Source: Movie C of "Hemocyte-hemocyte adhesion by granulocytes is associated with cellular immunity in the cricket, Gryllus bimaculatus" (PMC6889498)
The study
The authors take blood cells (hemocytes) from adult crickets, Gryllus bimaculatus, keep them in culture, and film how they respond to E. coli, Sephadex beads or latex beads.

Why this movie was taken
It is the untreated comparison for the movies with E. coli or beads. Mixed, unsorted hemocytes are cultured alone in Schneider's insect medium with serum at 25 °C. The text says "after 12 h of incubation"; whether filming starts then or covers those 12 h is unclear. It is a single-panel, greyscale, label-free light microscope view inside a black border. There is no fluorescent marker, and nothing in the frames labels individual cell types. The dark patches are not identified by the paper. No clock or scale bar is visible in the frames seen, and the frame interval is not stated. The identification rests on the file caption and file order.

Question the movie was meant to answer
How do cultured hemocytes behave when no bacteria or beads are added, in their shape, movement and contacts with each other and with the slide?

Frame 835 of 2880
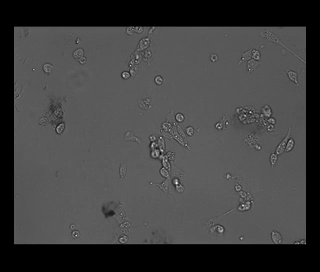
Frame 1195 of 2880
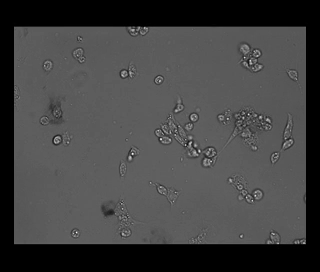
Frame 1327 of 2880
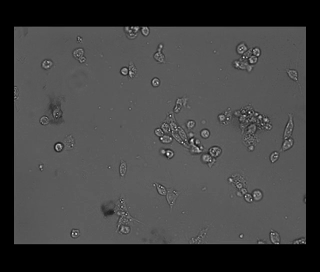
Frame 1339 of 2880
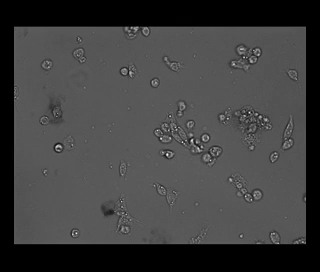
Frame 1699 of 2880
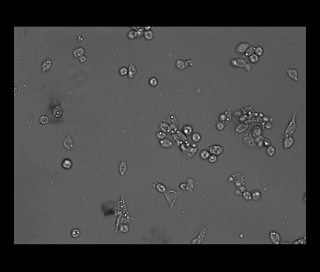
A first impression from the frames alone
Dark material may hold cells long-term, acting as a nodule seed in the untreated control. Seen: all three main dark sites end up with cells that stay. At the upper patch one round cell sits within it and another at its edge from about frame 904 to 2875. The lower patch starts with one angular pigmented cell. A bumpy, rosette-like cell lies beside it from about 411, a spread granular cell appears around 575-740, and a round cell sits at its base from about 1314. The right-hand aggregate lies over a grey smudge from frame 1 and never disperses. Many contacts elsewhere break. My notes stressed that one visitor left the upper patch and missed this slower retention. Known: insect hemocytes form nodules around foreign or melanized matter. Inference: endogenous debris could act as an uncontrolled target, so the control may not be target-free. A dark smudge at the lower edge gathers no obvious cells, which weakens the idea.

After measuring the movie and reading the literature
One dark patch shows no capture of cells
At the clearest of three dark patches in an untreated cricket blood-cell culture, all four moving cells seen to come near left again and neither of the two cells that stayed was seen to arrive, while the other two sites did gain cells, as did a cluster with no dark material.

Missing tests first: nothing in this movie identifies the dark material, and no matched field without it, stain or inhibitor exists. A per-cell residence comparison failed because tracking hopped between granules, so I used occupancy, which is biased towards the dark sites. On that measure the sites did better, 8/8 against 24/30 elsewhere from frame 1311, not significantly (Fisher p = 0.31; 0.16 from 906; 1.0 from 1751). An earlier, more biased version gave p = 0.015.

The reader is right that cells end up at all three sites. How they got there differs between sites.

At the upper patch, neither of the two remaining cells was seen to arrive. One is a spread cell present in frame 1 that retracts and rounds in place; the other emerges from the patch texture, with no entrant seen. All four moving cells that came near left, one only after about 400 frames. This patch gives no support for capture.

At the lower patch one resident cell rounds against the pigment, and two newcomers stay. Both sit beside granular cells and their network, not visibly on pigment.

At the right, an aggregate already exists in frame 1 and at least four cells join. They join at other cells, but some of these lie at the smudge, so the two influences cannot be cleanly separated. This is the site where seeding remains possible: its gain in cell texture is at the 95th percentile of equal boxes. A central cluster without dark material gains more (99th), a second such cluster gains less (77th), and the bottom smudge is ordinary (42nd).

Meanwhile the whole culture slows: turnover of cell-covered pixels falls from about 0.35 to 0.07. Late stays are therefore common with or without dark matter. This slowing is absent in Movie 1, so it is not a general property of the four movies. Its cause is untested, and contact with other cells did not consistently predict staying.

The simplest account is resident cells, ordinary joining of cells to cells, and lost motility; about 70% likely. A weak seeding effect is not excluded.

The paper describes attachment and rare aggregation in this movie but, in what I read, no dark material (Figures 1-3). The nearest opened paper reports untreated silkworm hemocytes aggregating on glass through granulocyte fibres. What is left as new is a description of three sites, without a demonstrated effect.

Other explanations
(1) Dark endogenous material retains cells (reader): about 15%. For: right site gain, 6 or more newcomers at two sites, full occupancy. Against: 4/4 departures at the upper patch, lower newcomers beside granular cells, bottom smudge, no significant difference, equal or larger no-dark cluster. Low power: three sites, one field.
(2) The patches are remains, footprints or clots made by cells before filming. Could hold together with the best explanation; about 45% for that origin. For: spread cells co-located in frame 1. Against: nothing filmed earlier, no stain.
(3) Right and bottom smudges are out-of-plane shadows: about 15%. For: blurred while cells are sharp. Against: fixed position.
(4) Splice or drift artefact: under 3%.

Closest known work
Nearest: PMC4015701 (opened, passages): untreated silkworm hemolymph left on glass aggregates through granulocyte fibres containing hemocytin. Same: target-free hemocyte aggregation on a slide. Differs: species, fixed cells, short times. Left as new here: only the description of these particular dark patches, with no demonstrated effect.
PMC6889498 (source, opened): attached cells and rare aggregation in the same movie; dark material not discussed in passages read.
PMC10321396 (opened, passages): cells attach to melanized aggregates about 2-6 h after microbes; differs by microbial trigger, in vivo.
PMC4199487 (opened, passages): fly hemocytes encapsulate degenerating self-tissue; differs by genetics, in vivo, lamellocytes.
PMC6780253, PMC7818094: abstracts only, not opened.

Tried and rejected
My own first headline, that cells at dark sites mostly never arrived, was dropped: at least 6 newcomers stayed at two sites. Backward peak tracking hopped between granules. Occupancy dates (p = 0.015) biased by patch texture and clustering. Hand-drawn cluster boxes of unequal size replaced by equal boxes. Patch darkness confounded by cells entering the boxes. Frame-difference motility noisy. Contact as the cause of persistence: inconsistent. Cricket literature searches found nothing beyond the source.

